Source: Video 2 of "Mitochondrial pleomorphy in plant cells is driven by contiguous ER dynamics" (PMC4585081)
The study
The authors image living cells of Arabidopsis thaliana seedlings, vary light, sugar and oxygen supply, and ask how the shape of mitochondria relates to the endoplasmic reticulum (ER) around them.

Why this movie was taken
It is part of the simultaneous imaging of both organelles in a seedling carrying two markers: mito-GFP (green, mitochondria) and RER, an RFP retained in the ER lumen (red, ER tubules and cisternae). In this set of experiments seedlings were held in water under a coverslip for 30-45 min and then given about 30 s of bright light; the caption does not restate this for the movie. Observations were usually made in mid-hypocotyl cells. Single-panel confocal time-lapse, about 1.5 min in total; no clock is printed. The usual interval was 3.79 s, but the file has more frames than this implies, so the time per frame is uncertain. Scale bar 10 µm. Chlorophyll autofluorescence was also recorded in green tissues; the magenta colour is not explained.

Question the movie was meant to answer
How do the shape and position of mitochondria change over time, and how do they relate to the neighbouring ER?

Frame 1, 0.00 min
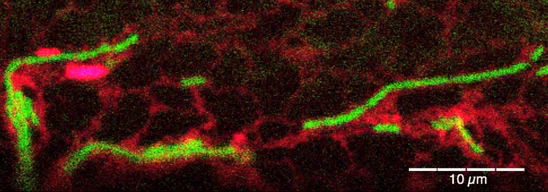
The mitochondria in this hypocotyl cell are in an elongated state, lying along the ER in what is probably the thin cytoplasm pressed between plasma membrane and vacuole. RER fills the ER lumen, showing tubules joined into polygons with denser patches that may be small cisternae or bundled tubules; mito-GFP marks the mitochondria.

In other work, plant mitochondria are mostly separate bodies 1-2 µm long, carried by myosins on actin, their length set by the balance of fusion and dynamin-related division. Here one smoothly bent mitochondrion runs about 20 µm, while a few others are only about 2 µm, so elongation is not uniform. Its mito-GFP falls to about 60% of the flanking signal at two points, roughly 5.5 µm from one tip and 7 µm from the other; these could be constrictions or end-to-end junctions, so it may not be one undivided body. At the cell corner several mitochondria appear bundled, and single organelles cannot be told apart there.

Long mitochondria fit low oxygen under the coverslip, which could favour fusion over division, though one frame cannot show the cause. The long mitochondria follow ER-rich strands; overlapping signal means proximity within optical resolution, not proven membrane contact. The intensely bright, spindle-like bodies are probably ER bodies, dilated ER stores common in Arabidopsis seedlings, but the one with a magenta core could be a plastid.

The movie will test whether mitochondria keep this form, and whether their bends, breaks and movements track the ER.

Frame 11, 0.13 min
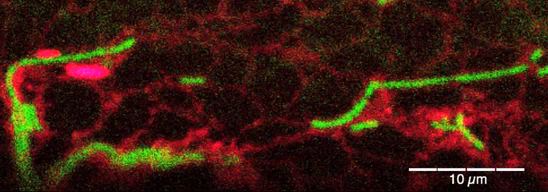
The long mitochondrion is being bent, probably by pulling forces acting locally, without dividing or clearly changing length. Its gentle curve sharpens into a kink that shifts about 1.5 µm along the cell, while the far end stays put and the near tip draws back slightly; it remains about 20 µm long. The kink also travels along the organelle, from about 2.5 to 1.2 µm from the nearer dip in mito-GFP. Both dips recur at the same distances along its length, so they are probably real structures rather than noise. The ER patch beneath reshapes too, forming a triangle with its apex at the kink. The short mitochondrion at the patch's lower edge slides about 2 µm the same way. Actin-myosin could be dragging both organelles, or the ER could be a tether; this movie cannot separate these.

The coupling is not uniform: ER tubules beside another short mitochondrion rearrange while it barely moves. In the lower bundle a gap now separates a small end piece, which could be division, but separate organelles sliding apart or leaving focus would look the same. All changes arrive in one step, so speeds are uncertain.

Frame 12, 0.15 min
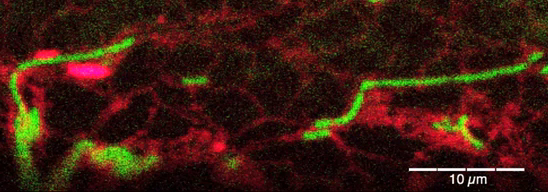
The mitochondria are being moved individually, some by several micrometres, while neighbours stay put. The short mitochondrion has probably run about 4 µm past the bend of its long neighbour and now lies against that one's near tip, on an ER strand. Both ends remain distinct, so this is close apposition, not demonstrated fusion. The long mitochondrion's kink shifts another 0.7 µm or so the same way and its lower limb steepens, with ER still gathered beneath it. At its far end, a gap to a small body has closed, from contact, fusion or a focus change.

The lower bundle draws back about 4 µm into a thicker clump, leaving its end piece behind; the two were therefore probably already unconnected, though division remains unproven. ER persists where the bundle withdrew, and the adjoining polygon is remodelled, so the organelles share routes without moving as one unit. Actin-myosin transport is the likely motor, but actin is unlabelled here.

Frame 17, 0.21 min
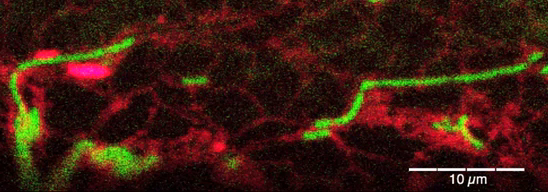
The cell shows no new biology here: mitochondria and ER keep exactly the same shapes and positions, and even the fine speckle of the mito-GFP and RER signals repeats. This is therefore almost certainly one confocal scan held over several movie frames, so it is not evidence that the organelles paused or that the short mitochondrion is stably docked at its long neighbour's tip. That pair still has two distinct ends, and a faint notch remains between the long mitochondrion's far end and the small body there, so neither contact can be called fusion.

The hold does help with timing. If each scan lasts about the usual 3.79 s, the short mitochondrion's earlier run of roughly 4 µm averaged about 1 µm/s. That is within the range known for myosin-driven organelle movement in plant cells, though the frame timing is uncertain and the path between scans was not seen.

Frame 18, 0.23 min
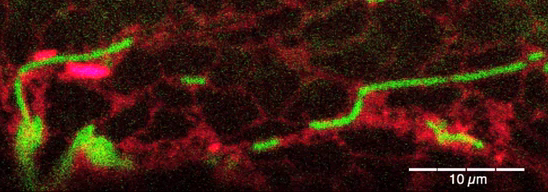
The short mitochondrion's contact with its long neighbour was transient and did not lead to fusion. It has left the neighbour's tip and travelled about 4 µm further the same way along an ER strand, keeping its length. Another step of that size fits sustained, probably myosin-driven transport, while the isolated short mitochondrion nearby hardly moves.

The long mitochondrion's kink shifts only about 0.5 µm, with the ER apex still beneath it. A gap reopens at its far end, so the small body there was probably only touching. The notch across its long arm, at the same place as in every earlier scan, now falls to about 40% of the flanking mito-GFP, from about 60% at the start; it may be a deepening constriction, though an end-to-end junction drawn taut would look the same.

Within the dense ER, the branched mitochondrial shape becomes a single zigzag, more likely overlapping organelles realigning than proven fusion. The lower bundle retracts another 2 µm or so into a compact clump, while ER tubules persist and rearrange into clearer polygons nearby.

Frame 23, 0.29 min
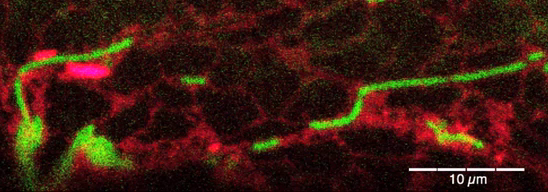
The mitochondria and ER show no new behaviour here: every organelle keeps its shape and place, and even the fine speckle of mito-GFP and RER repeats, so this is again one scan held over several movie frames. The stillness therefore does not mean that transport has stopped, and it adds no further test of the recurrent notch in the long mitochondrion as a possible division site.

The held scan does show what lies between the recently separated pair. An RER-labelled strand runs on across the roughly 3 µm gap between the short mitochondrion and its long neighbour, while no mito-GFP bridge is visible there. That supports transient contact without fusion, although a very thin matrix connection could be too dim to detect. The ER strand lies along the route the short mitochondrion took, but whether it guides the organelle or simply shares an unlabelled actin track with it remains open.

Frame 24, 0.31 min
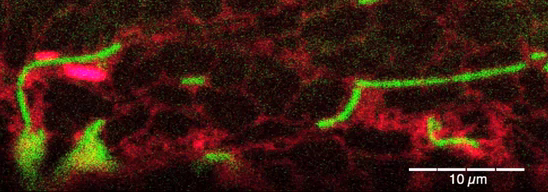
The short mitochondrion is probably still being carried the same way along the ER-rich strand, about 4 µm again at an unchanged length of 2 µm or so. Repeated steps of similar size favour steady, motor-driven transport over diffusion, and the RER strand remains where it passed. Its identity is less certain this time, because faint mito-GFP already lay near its new position and another mitochondrion could have come into focus.

The long mitochondrion's kink sharpens and shifts about 0.8 µm with the ER apex, while its near tip draws in roughly 0.6 µm, so local pulling probably continues. The kink has now reached the dip about 5 µm from the near tip, so bend, dip and ER apex coincide. The notch in the arm recurs at the same place as in every earlier scan, which makes a real narrowing or junction more plausible than noise, but both sides move as one and no division is visible.

The zigzag mitochondrion folds into an L as nearby ER rearranges. The lower bundle reshapes from a two-lobed clump into a peaked mass, with mitochondria still too crowded to separate.

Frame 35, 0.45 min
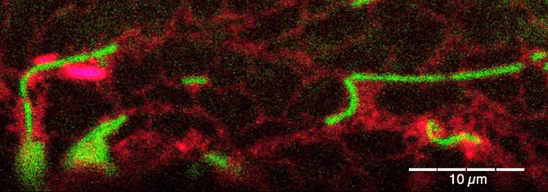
The long mitochondrion is being bent further rather than carried along whole. Its kink advances another 0.9 µm or so, while its near tip draws back by a similar amount, so the lower limb now bows into a hook. ER still fills the hollow of the bend. Opposed movements within one organelle suggest separate pulling points, or slack from one pull relaxing elsewhere. The notch in the arm deepens to a narrow gap with under 40% of the flanking mito-GFP, which strengthens the case for a tightening constriction or an end-to-end junction, but the two sides have not separated.

The short mitochondrion's apparent run stalls: it tilts but barely advances. Either transport paused, or this is a different organelle, which weakens my earlier case for steady transport.

The lower bundle extends its arm about 2 µm toward an arc of ER, which probably marks a shared path. In the left-hand mitochondrion, the thin break just below the bend is clearer, but it is not new: mito-GFP has dipped at this point, 10 µm from the organelle's free end, since the start, while the organelle shifted past the cell corner. It therefore belongs to the mitochondrion, as a constriction or junction; the pieces remain aligned, so division is unproven.

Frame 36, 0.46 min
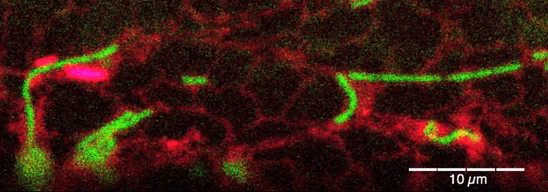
The long mitochondrion starts to come apart at the kink. The hooked limb slides past the end of the long arm by almost 1 µm while its tip draws in by about 0.7 µm, so it shifts with its length of roughly 5 µm nearly unchanged. The parting lies where mito-GFP has dipped since the first scan, and RER there is near its highest along the whole organelle, filling the bend. This could be fission completing at a narrowed, ER-associated site, or two abutting mitochondria being pulled apart; "single 20 µm mitochondrion" is therefore doubtful. The notch along the arm deepens a little further, to about 30% of the flanking signal, with little RER beside it.

The lower bundle extends its arm another 2 µm or so, along an ER strand that already lay ahead of its tip, so the ER marks a route in advance. Two tips now show, confirming that the arm holds at least two parallel mitochondria, probably sliding on shared actin.

The putative running mitochondrion blurs and shifts about 2 µm back: a reversal, or another organelle. The left-hand mitochondrion's dip below its bend is shallower but still at the same point along the organelle, so it has not healed or vanished.

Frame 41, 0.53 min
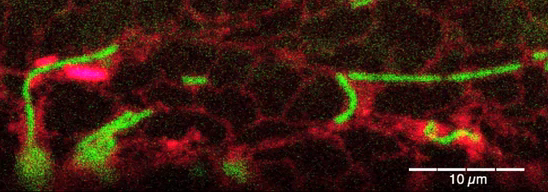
The mitochondria and ER show no new behaviour: every organelle, and even the fine speckle of mito-GFP and RER, repeats, so this is again one scan held over several movie frames. The parting at the kink therefore still rests on a single scan. The notch in the long arm does not, having recurred and deepened since the start, but whether either site is division or the separation of abutting mitochondria remains open.

The held scan does suggest why the isolated short mitochondrion has hardly moved while others travelled micrometres. It lies against a small triangular RER patch, from which a thin tubule runs to the polygon edge below, so it probably sits at an ER junction. In other plant cells, an ER-plasma membrane tether sits on stable spots along relatively stationary ER (PMC5100027). A tether there could hold this mitochondrion, but simple lack of motor engagement would look the same, and neither tethers nor actin are labelled.

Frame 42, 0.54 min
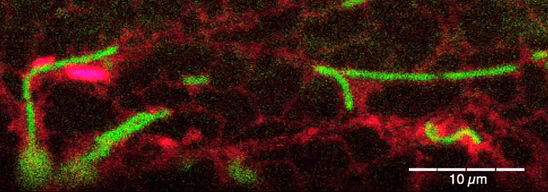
The short limb at the kink now behaves as a separate mitochondrion, sliding lengthwise past the end of the long arm. Its upper end pushes about 2 µm beyond the contact while its lower tip is drawn up by roughly 1.5 µm, and its length stays near 5 µm. It therefore moves as a unit along its own axis, probably pulled by myosin, although whether it was ever continuous with the arm remains unknown. RER still fills the angle between them.

In the long arm, the notch hardly changes, staying narrow at roughly a third of the flanking mito-GFP. It has neither closed nor widened into a parting, so this point remains thin or tightly abutted while both sides hold their line.

The lower bundle slides out of the corner clump, its tip advancing about 1.5 µm to where ER already lay ahead, with RER now hugging its side near the tip. As its base thins, a trailing piece becomes distinguishable, so the clump was probably several overlapping mitochondria. The isolated short mitochondrion again stays put, in a genuinely new scan this time.

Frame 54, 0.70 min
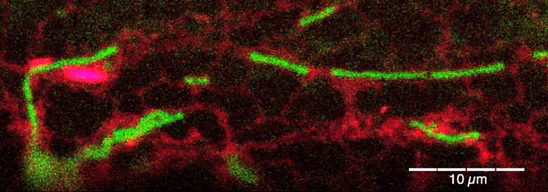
The short limb is now clearly a separate mitochondrion, which straightens and leaves the long arm, led by its front tip. In two successive scans it advances about 2.5 and then 3 µm while staying near 5 µm long, so the earlier curve was a flexible body dragged around a bend rather than fixed shape. If scans are 3.79 s apart, this is about 0.7-0.8 µm/s, consistent with myosin transport. An RER strand spans the new 2 µm gap, with no mito-GFP bridge visible. The break formed at a dip that stayed about 15 µm from the far end, with ER gathered at it, so fission at a pre-narrowed site is plausible; two mitochondria in tight end-to-end contact remain possible.

ER does not follow the departing mitochondrion as a unit: its triangular patch stays under the arm and narrows to a stalk. The arm shifts about 1 µm the same way, with both halves moving together despite the notch.

In the left-hand mitochondrion a second narrowing appears about 7.6 µm from its free end, where mito-GFP was nearly even before and now falls to just over half. This one formed while we watched, as expected of a new constriction.

The lower bundle opens a small loop, then becomes a staggered chain, supporting several mitochondria sliding over one another. The zigzag mitochondrion flattens as nearby ER rearranges, while the isolated short one still stays put.

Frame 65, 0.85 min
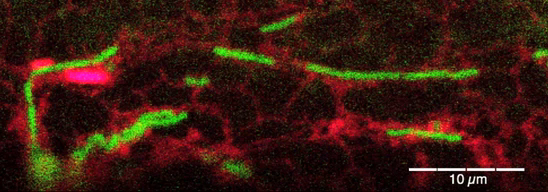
Several mitochondria are now being carried the same way, probably by myosins on similarly oriented actin bundles. In one new scan, the freed 5 µm mitochondrion advances another 3 µm, the long arm follows by about 2.2 µm, and the mitochondrion above moves about 3 µm. The isolated short mitochondrion and left-hand bent one stay put, so this is not drift of the whole cell.

The arm glides with its length of about 15 µm preserved, and both halves travel together although the notch persists, so they remain joined or tightly abutting. Its front curves upward toward the departing mitochondrion, along an ER strand spanning the gap. The ER patch beneath shifts only about 1 µm, so mitochondrion and ER slip past each other while sharing a route.

The zigzag mitochondrion straightens, leaving a small mito-GFP patch beside it amid dense ER, perhaps an overlapping organelle. The lower bundle becomes wavy toward the corner while its tip hardly advances, suggesting local compression or slack.

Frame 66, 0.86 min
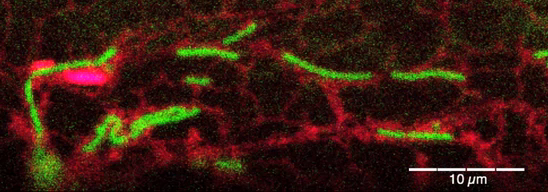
The long arm has parted at its persistent notch into two mitochondria, about 8 and 6.5 µm long, probably because its front half is pulled faster than its rear. The front piece advances roughly 2-2.5 µm and the trailing one only about 1 µm, leaving a gap near 2 µm with no mito-GFP bridge. The break falls where the signal had been thin since the first scan, so this could be completed division or two abutting mitochondria separating; it still needs a second scan. The prominent ER stalk meets the front piece over 3 µm from the break, and RER was not raised at the notch in the scans before, so no obvious ER structure marks the site, although thin tubules could be missed.

The freed mitochondrion and the one above each travel another 3 µm or so, consistent with myosin transport, while the isolated short one stays put against its ER junction.

The lower bundle moves the opposite way, its tip advancing about 1 µm as its rear part buckles into a tight fold. Transport directions therefore differ locally within the cell.

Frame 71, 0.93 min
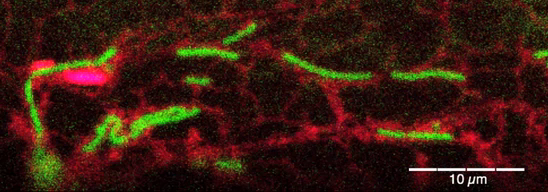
The mitochondria and ER show no new behaviour: every organelle, and even the fine speckle of mito-GFP and RER, repeats, so this is again one scan held over several movie frames. The parting of the long arm therefore still lacks its second scan, and division versus separation of abutting mitochondria stays open.

The held scan does show that the straightened, formerly zigzag mitochondrion may not be a single unit. A narrow dip in mito-GFP separates a segment of about 2.5 µm from one near 4 µm, in line with each other, much like the notch at which the long arm later parted. This could be a constriction or two mitochondria end to end, and one scan cannot exclude a local dip in signal. RER lies along both sides, but no distinct tubule can be seen crossing the dip. In other cells ER tubules can mark mitochondrial division sites; ER this dense makes such a crossing hard to resolve here.

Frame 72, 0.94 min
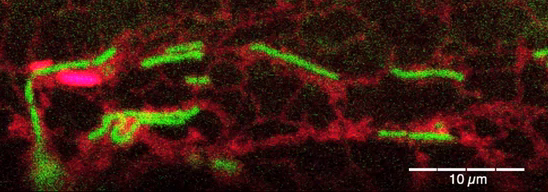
The long arm has truly come apart: in a second scan the front mitochondrion pulls away by almost 3 µm while the trailing one barely moves, widening the gap from about 2 to 4.5 µm. No mito-GFP bridge remains, although faint RER still spans the gap. Unequal pulling probably completed the parting; whether it was division or separation of abutting mitochondria is undecided. The front piece keeps its length near 8 µm and straightens as its rear draws level with the ER stalk, which stays nearly in place, so it slides past the ER.

The freed mitochondrion advances another 3 µm, but the smaller one above covers nearly 5 µm and draws alongside it, suggesting independent motors on a shared route. They stay distinguishable, so fusion is not shown.

The lower bundle's fold curls into a loop around an RER patch, its tip staying put. The dip in the formerly zigzag mitochondrion recurs, strengthening a real junction or constriction. The left-hand mitochondrion now shows three narrow dips, about 2, 7.6 and 10 µm from its free end; the two beyond the bend fall to below half the flanking mito-GFP, yet its segments stay in line. A shallow dip across the isolated mitochondrion comes and goes between scans, so it says little about division.

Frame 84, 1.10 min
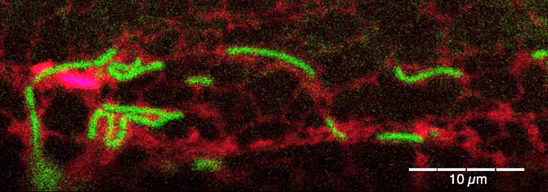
The formerly zigzag mitochondrion has probably come apart at its recurrent dip. After one scan still aligned, the next shows a piece about 2.3 µm long lying obliquely on the ER strand and another near 4 µm, matching the segments seen earlier, with no mito-GFP bridge across a gap of nearly 3 µm. Both shifted the same way, the smaller farther, consistent with unequal pulling. The small piece could instead have entered focus, and division versus separation of abutting mitochondria remains undecided.

The left-hand mitochondrion's newer narrowing, below its bend, deepens to about 30% of the flanking mito-GFP, a level the long arm's notch also reached before it parted. No separation follows here, perhaps because this organelle is hardly being pulled.

Transport elsewhere slows. The front piece of the long arm advances only about 1 µm per scan, arching along ER without obvious shortening, while the trailing piece stays behind and bends. The freed mitochondrion and its companion reach dense ER near the ER body and curl into a hook, perhaps because the front is held while the rear keeps moving; overlap prevents calling fusion.

The lower bundle resolves into an upper mitochondrion alongside a tightly folded one, its hairpin lengthening with RER within the folds. Mitochondria therefore bend sharply without visibly breaking there, while the isolated short one stays put.

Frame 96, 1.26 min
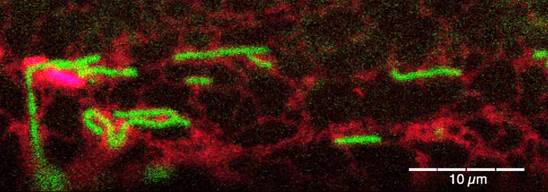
The two pieces of the formerly zigzag mitochondrion now travel independently, probably pulled by separate myosins on diverging actin tracks. The small one, still about 2 µm long, climbs away in two steps of roughly 4.5 µm, following an ER strand that lay ahead of it, and ends against the rear of the long arm's front piece. This makes a Y-shape; mito-GFP overlap suggests contact, not proven fusion. The 4 µm piece barely moves in the first scan, then slides about 3 µm along the lower ER route, leaving a dense ER patch behind.

The front piece speeds up again to 2-2.5 µm per scan and straightens without obvious shortening, while the trailing piece and the isolated short mitochondrion hold position. Near the ER body, which itself shifts just over 1 µm, the hooked mitochondrion uncurls and slides alongside its neighbour. In the lower bundle, the tight hairpin opens to a V and its free limb curls round ER, so these bends are flexible and reversible rather than commitments to division.

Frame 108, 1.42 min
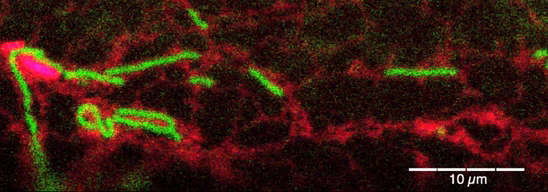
The small mitochondrion's contact was again transient: it probably leaves the front piece of the long arm without fusing, moving about 4 µm up another faint ER strand. The 4 µm piece now turns off the lower ER route, covering roughly 5.5 and then 4 µm, and ends on the RER strand visible ahead of it one scan earlier. This revises my "diverging tracks", since both pieces take the upward route at different times, probably on shared actin.

The front piece advances about 4 and then 2 µm until its tip touches the mitochondrion beside the ER body. The trailing piece loses its hook without moving on, and the isolated one only tilts.

The ER body shifts about 1 µm per scan together with the bend of the left-hand mitochondrion wrapping it, while a companion mitochondrion slides past along the same bend, so coupling and slippage coexist. In the lower bundle, the free limb curls into a ring about 2 µm wide around RER; overlap cannot prove that its tip has fused.

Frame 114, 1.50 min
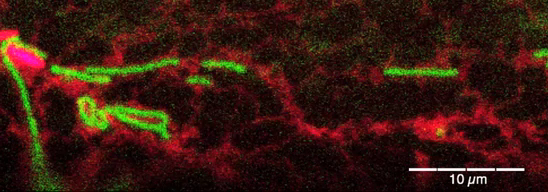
The 4 µm mitochondrion is still being carried along the ER-lined route, probably by myosin. In one new scan it advances about 4 µm and swings from oblique to nearly level, ending some 2 µm behind the front piece of the long arm. The arched ER strand it followed remains as a clear, thinner line, so ER is left behind rather than towed. The small mitochondrion is no longer visible, having left the field or focus.

The front piece moves nearly 2 µm and slides further alongside its neighbour by the ER body, so their contact is again sliding without demonstrated fusion. The ER body shifts about 1.5 µm more, together with the bend wrapping it. The limb below straightens, but its two dips persist about 2.4 µm apart, so it remains a chain of segments, held together or still joined, rather than a body shown to be continuous.

In the lower bundle, the ring narrows to an oval while ER signal remains inside it. The trailing and isolated mitochondria hold position, so movement remains local, and neither shortens visibly.

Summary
In this hypocotyl cell, long, flexible mitochondria come apart at narrowed points while sharing routes with an ER network that is itself being remodelled; they probably slide on unlabelled actin driven by myosin. At the start, a 20 µm mitochondrion already has two dips in mito-GFP, about 15 and 7 µm from its far end. A kink forms and travels along it to the first dip, with ER gathered beneath (0.00-0.31 min). There a short limb slides past the arm (0.46-0.54 min) and leaves as a 5 µm mitochondrion (0.70 min). The second dip deepens to about a third of the flanking signal, and the arm parts there into pieces about 8 and 6.5 µm long (0.86-0.94 min), so one elongated body ends as three units. The zigzag mitochondrion comes apart similarly by 1.10 min, and the left-hand one gains a new narrowing from 0.70 min without separating. The pieces then travel independently, mostly the same way, at steps consistent with myosin transport. Contacts form and break without demonstrated fusion (0.15-0.23, 1.26-1.42 min). The lower bundle resolves into individual mitochondria that fold and loop around ER (0.85-1.50 min). Neighbours that stay put show that movement is controlled locally. Several apparent pauses were held scans and say nothing about the cell.

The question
The movie answers partly. It shows clearly that mitochondria bend, straighten, part and move several micrometres between scans, often along ER strands already lying ahead (0.46, 1.26, 1.42 min). Bends coincide with ER patches at 0.13-0.46 min, and the first break site lies at the ER apex, whereas the second has no raised RER. The probable ER body moves with the mitochondrial bend around it at 1.26-1.50 min. Yet mitochondria also slide past ER that lags or stays behind (0.70, 0.94, 1.50 min), so the association is close but not rigid. The authors' caption calls the long mitochondrion's parting fission into three units; sites marked in advance fit that, but matrix GFP alone cannot exclude abutting mitochondria. The movie cannot show whether ER drives these changes or both follow actin. It contains no oxygen or light comparison, so it cannot identify what caused the elongation.

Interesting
1. Break sites are marked in advance. Both dips in the long mitochondrion stay at fixed distances along it from the first scan until it parts, and the left-hand mitochondrion carries similar dips, one appearing and deepening from 0.70 to 1.10 min. They could be slow constrictions or end-to-end junctions; I am confident they recur, but unsure of their nature. The pieces keep their length after parting, unlike the study's post-hypoxia movie, where released pieces shorten and some round up, so little tension seems stored here. Photoconverting matrix protein on one side would test continuity; labelled DRP3, which localises to constriction sites in plants (PMC8196625), would test for division machinery.

2. The isolated short mitochondrion stays beside its small ER patch throughout while others pass within micrometres. It may be tethered at an anchored ER junction, or lack motor engagement (moderate confidence in selective immobility, low in a tether). Label actin and ER-plasma membrane contact proteins, then depolymerise actin: a tethered mitochondrion should wander less than its neighbours.

3. Mitochondria in the lower bundle form hairpins and ring-like loops enclosing ER (0.94-1.50 min). ER could act as a core for bending, or compression could buckle them; closed rings are unproven. Faster three-dimensional imaging with an outer-membrane marker, with and without myosin inhibition, would help.

